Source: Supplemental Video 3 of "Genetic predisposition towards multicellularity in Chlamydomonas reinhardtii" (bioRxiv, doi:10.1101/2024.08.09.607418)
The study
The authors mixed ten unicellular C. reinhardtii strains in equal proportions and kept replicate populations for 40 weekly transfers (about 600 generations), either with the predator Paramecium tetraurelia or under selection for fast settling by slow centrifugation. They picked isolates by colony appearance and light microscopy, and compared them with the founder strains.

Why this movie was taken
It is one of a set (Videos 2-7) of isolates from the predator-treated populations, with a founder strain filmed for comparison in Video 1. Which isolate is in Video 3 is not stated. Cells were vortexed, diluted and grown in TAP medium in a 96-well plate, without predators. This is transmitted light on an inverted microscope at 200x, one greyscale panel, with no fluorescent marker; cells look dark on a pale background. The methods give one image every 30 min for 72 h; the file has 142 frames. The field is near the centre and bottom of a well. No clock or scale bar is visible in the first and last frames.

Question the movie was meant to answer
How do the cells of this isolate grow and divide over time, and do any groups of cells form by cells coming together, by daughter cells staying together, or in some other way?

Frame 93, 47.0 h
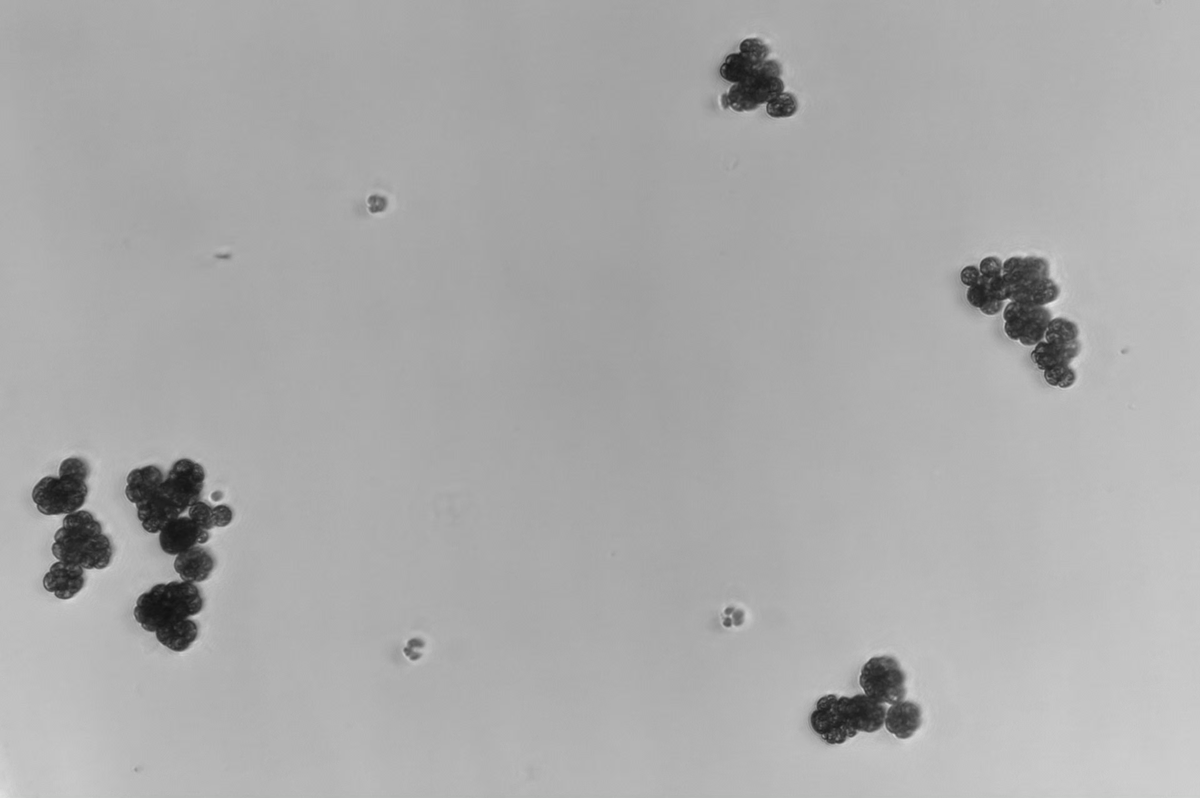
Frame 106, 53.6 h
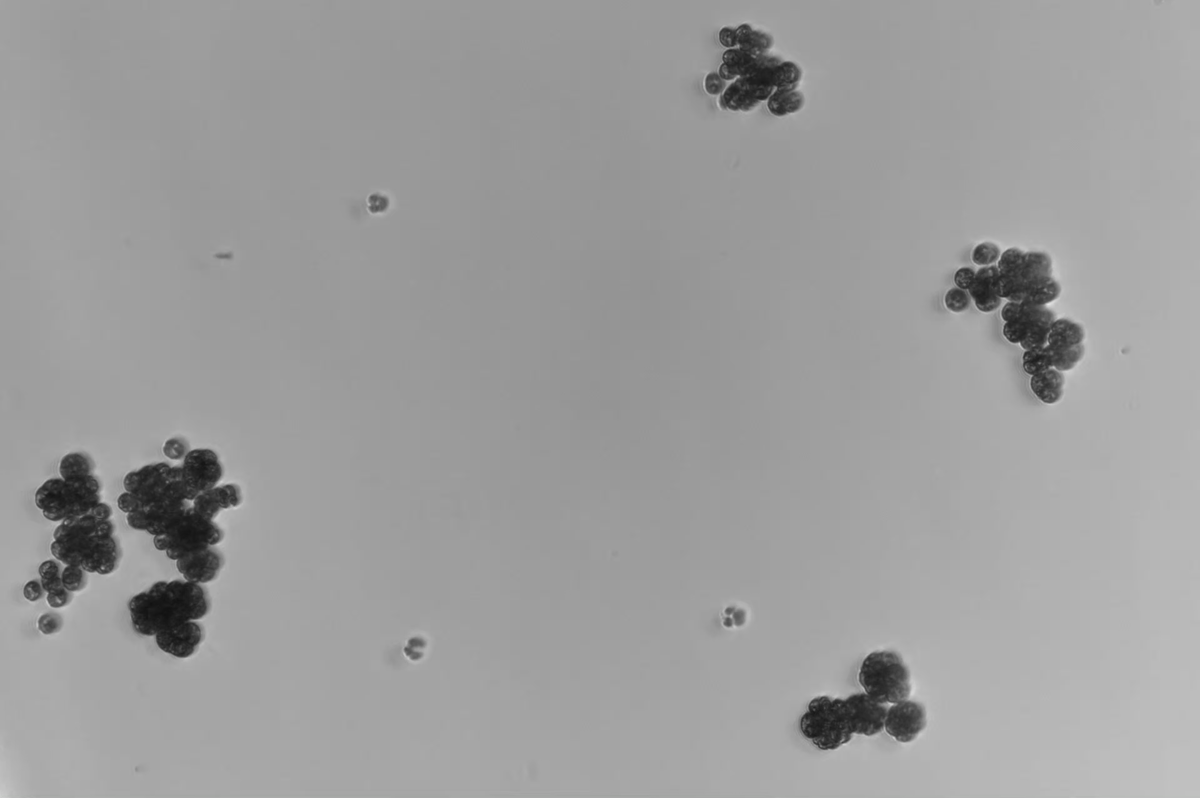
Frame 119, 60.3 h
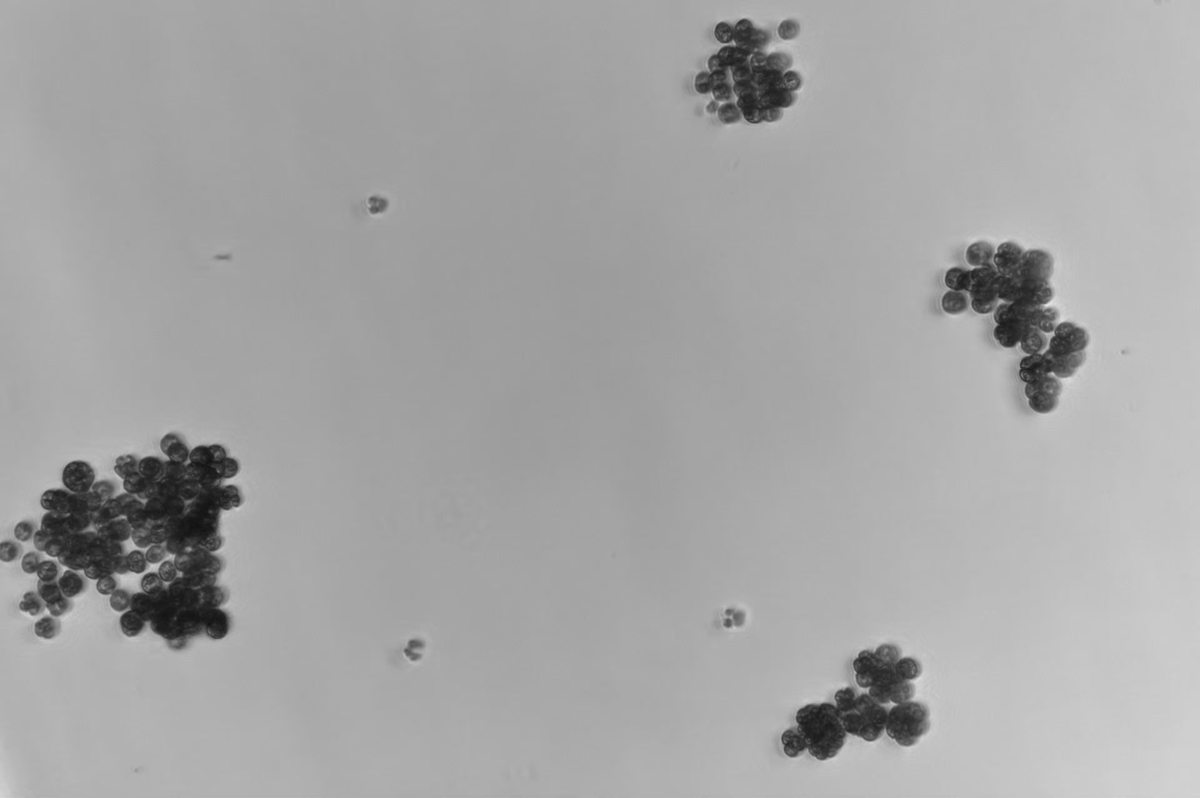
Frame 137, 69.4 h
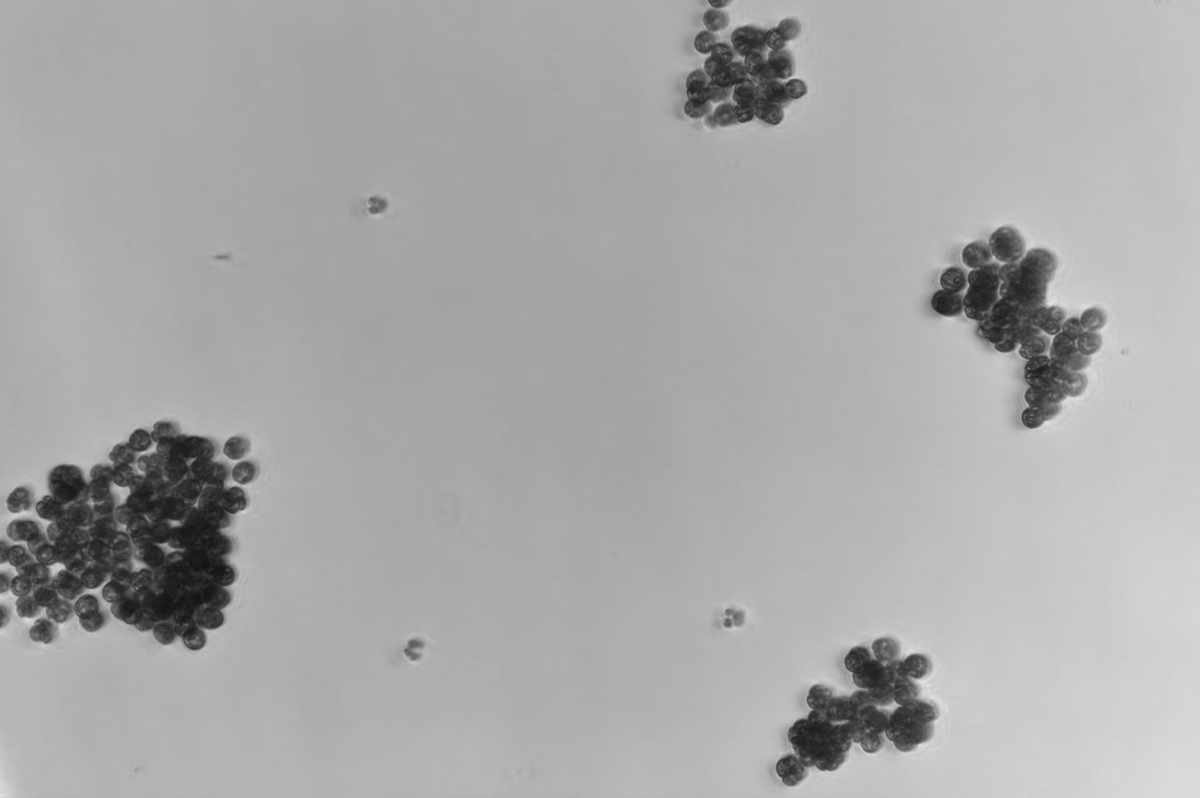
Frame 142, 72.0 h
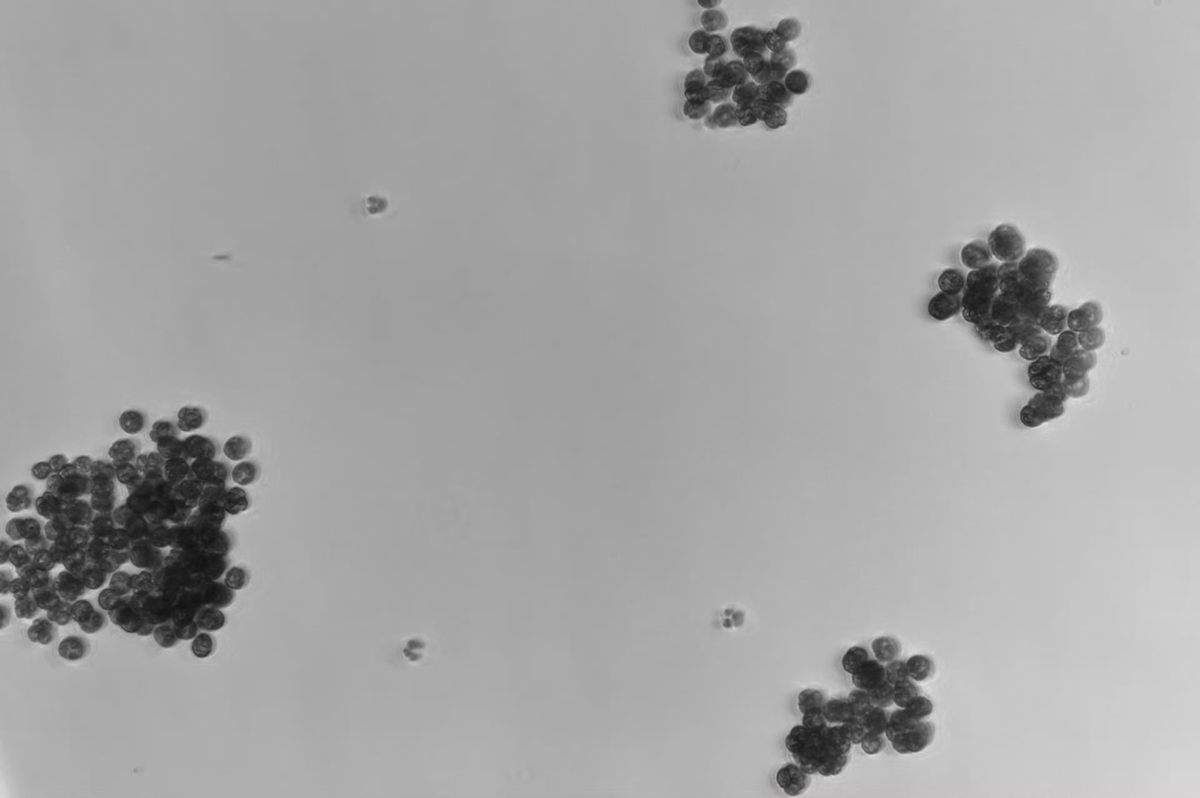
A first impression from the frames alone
Units shed from clusters divide and keep their own daughters, a possible group life cycle. Seen: a smooth round unit beside the disc becomes notched and then lobed at about 47.5-49 h. Units lying clear below the left-hand mass become lobed at about 59-60 h and remain lobed at 69.4 h. Inference: clusters break into single-cell or few-cell units, and each restarts a clonal group. That resembles growth, fragmentation and regrowth through a small bottleneck, which would limit genetic mixing in groups. The movie shows only the start of the regrowth, and the units barely leave their parents.

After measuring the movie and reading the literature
Two loose algal cells divided into small groups
In one movie of a predator-evolved alga, two smooth, cell-sized units that came loose from a cluster each later became a four-lobed group that held together for about half a day, but other loose cells did not divide while watched, a founder cell also held its daughters together, and published work already describes this kind of life cycle.

What cannot be tested comes first. Nuclei are not stained, so nobody can prove that a shed unit was one cell; no shed unit is followed through a second division or a fragmentation; and there is no matched count of how long founders hold a brood. A life cycle is therefore not shown.

What is seen is small but real. The unit beside the disc becomes notched at 47.5-48 h and lobed at 49 h, but it never leaves its cluster. Below the left mass, a compact group opens and round units come to lie clear. Two of these turn from smooth to about four lobes near 60 h and are still lobed groups at 72 h. The best one grew from 436 to 470 px while smooth and reached 679 px; its solidity dipped but recovered towards the end, so the images carry the claim. Drift and repeated frames do not explain it.

The count is 2 of 3 free units that could be followed for about 12 h, both from one small group. The third, by the top cluster, stayed smooth. Other free units were lost or appeared too late.

The other movies do not repeat the whole sequence. Clusters loosen in Videos 4, 5 and 7 but not visibly in Video 2. The tracked free cells in Videos 5 and 7 stayed smooth, 0 of 2. In Video 4 the lobed units that stand clear were already lobed before or when they did so, which is one of the first reader's own refuting conditions, though in another isolate's movie. In the founder, one group dispersed and another held its growing daughters for roughly 13-15 h if the frames are half an hour apart. Holding one brood together is therefore not distinctive of the evolved isolate.

The source paper reports clonal growth and multi-round persistence, and Fig. 3 shows sizes reaching down to about one cell; it does not describe propagules. Herron 2019 already measured mostly single-celled propagules in matching movies, a settling-selected isolate has the same kind of cycle with swimming propagules, and a field strain separates its daughters late.

I conclude: the shedding and division of two units is seen; retention is real but shared with a founder cell; a group life cycle with a small bottleneck is an untested inference about a known kind of biology. Isolating edge units with a nuclear marker beside the founder would decide.

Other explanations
1) Delayed hatching in a still well, not an evolved cycle (about 45%; overlaps with the best explanation). FOR: a founder cell in Video 1 is lobed by about frame 40-44 and together to frame 70, growing from 333 to 569 px (72-76 are contaminated by a double image), about 13-15 h if frames are 30 min apart, as long as U1. AGAINST: another founder group dispersed by frame 42; the paper states that evolved groups persist over multiple divisions. Not separable by the retention of a single brood.
2) Units already hold several cells when they leave. For U1 and U2 about 15%: smooth outline and size argue against, lack of stain and soft focus for. For the isolates generally it is likely true of some units: in Video 4 the upper-right unit is lobed at frame 105 before it stands clear at 141, and another is lobed when it first stands clear at 551.
3) Late-culture slowing at 60-72 h stalls hatching (about 20%). FOR: free cells in Videos 5 and 7 do not divide late. AGAINST: U1 grows 22% from frame 121 to 142. Medium not measured.
4) Aggregation making the lobes (under 3%): lobes form inside the unit's outline.
5) Focus, drift or codec artefact (under 3%).

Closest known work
Nearest: PMC6382799 (Herron 2019; passages opened). Same species, predator and 72 h 96-well time-lapse; classifies evolved life cycles and measures propagule size, mostly single-celled in most strains and up to 64 cells in some; cells may stay near in parent matrix. Differs: different outbred ancestors; single-celled propagules of strains B2-01 and B5-05 are described as motile. What is left as new: only that two non-swimming units in this other isolate divide beside the parent and hold together for about half a day.
PMC6124120 (passages opened): a settling-selected isolate whose swimming unicellular propagules grow clonally into clusters. Same cycle, different selection and motility. The original study it cites was not found or opened.
PMC13525550 (passages opened): field strain JG4-1 makes daughter clusters that separate late and incompletely without experimental evolution; supports delayed hatching.
PMC5718564, PMC9470158 (search openings only): theory of fragmentation life cycles.

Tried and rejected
My earlier draft counted Video 4 as a repeat; rejected, because its clear-standing lobed units were lobed before or on separation. The disc-edge unit is rejected as a propagule (never separates). Video 5 and 7 free cells are rejected as regrowth. Solidity is kept only as weak support because the before and after ranges overlap. Two segmentations failed: global threshold merged with the vignette and a wrong seed for U1. Local threshold plus watershed tracked U1 throughout and U2 in part, and mostly failed for the unit above the disc cluster.

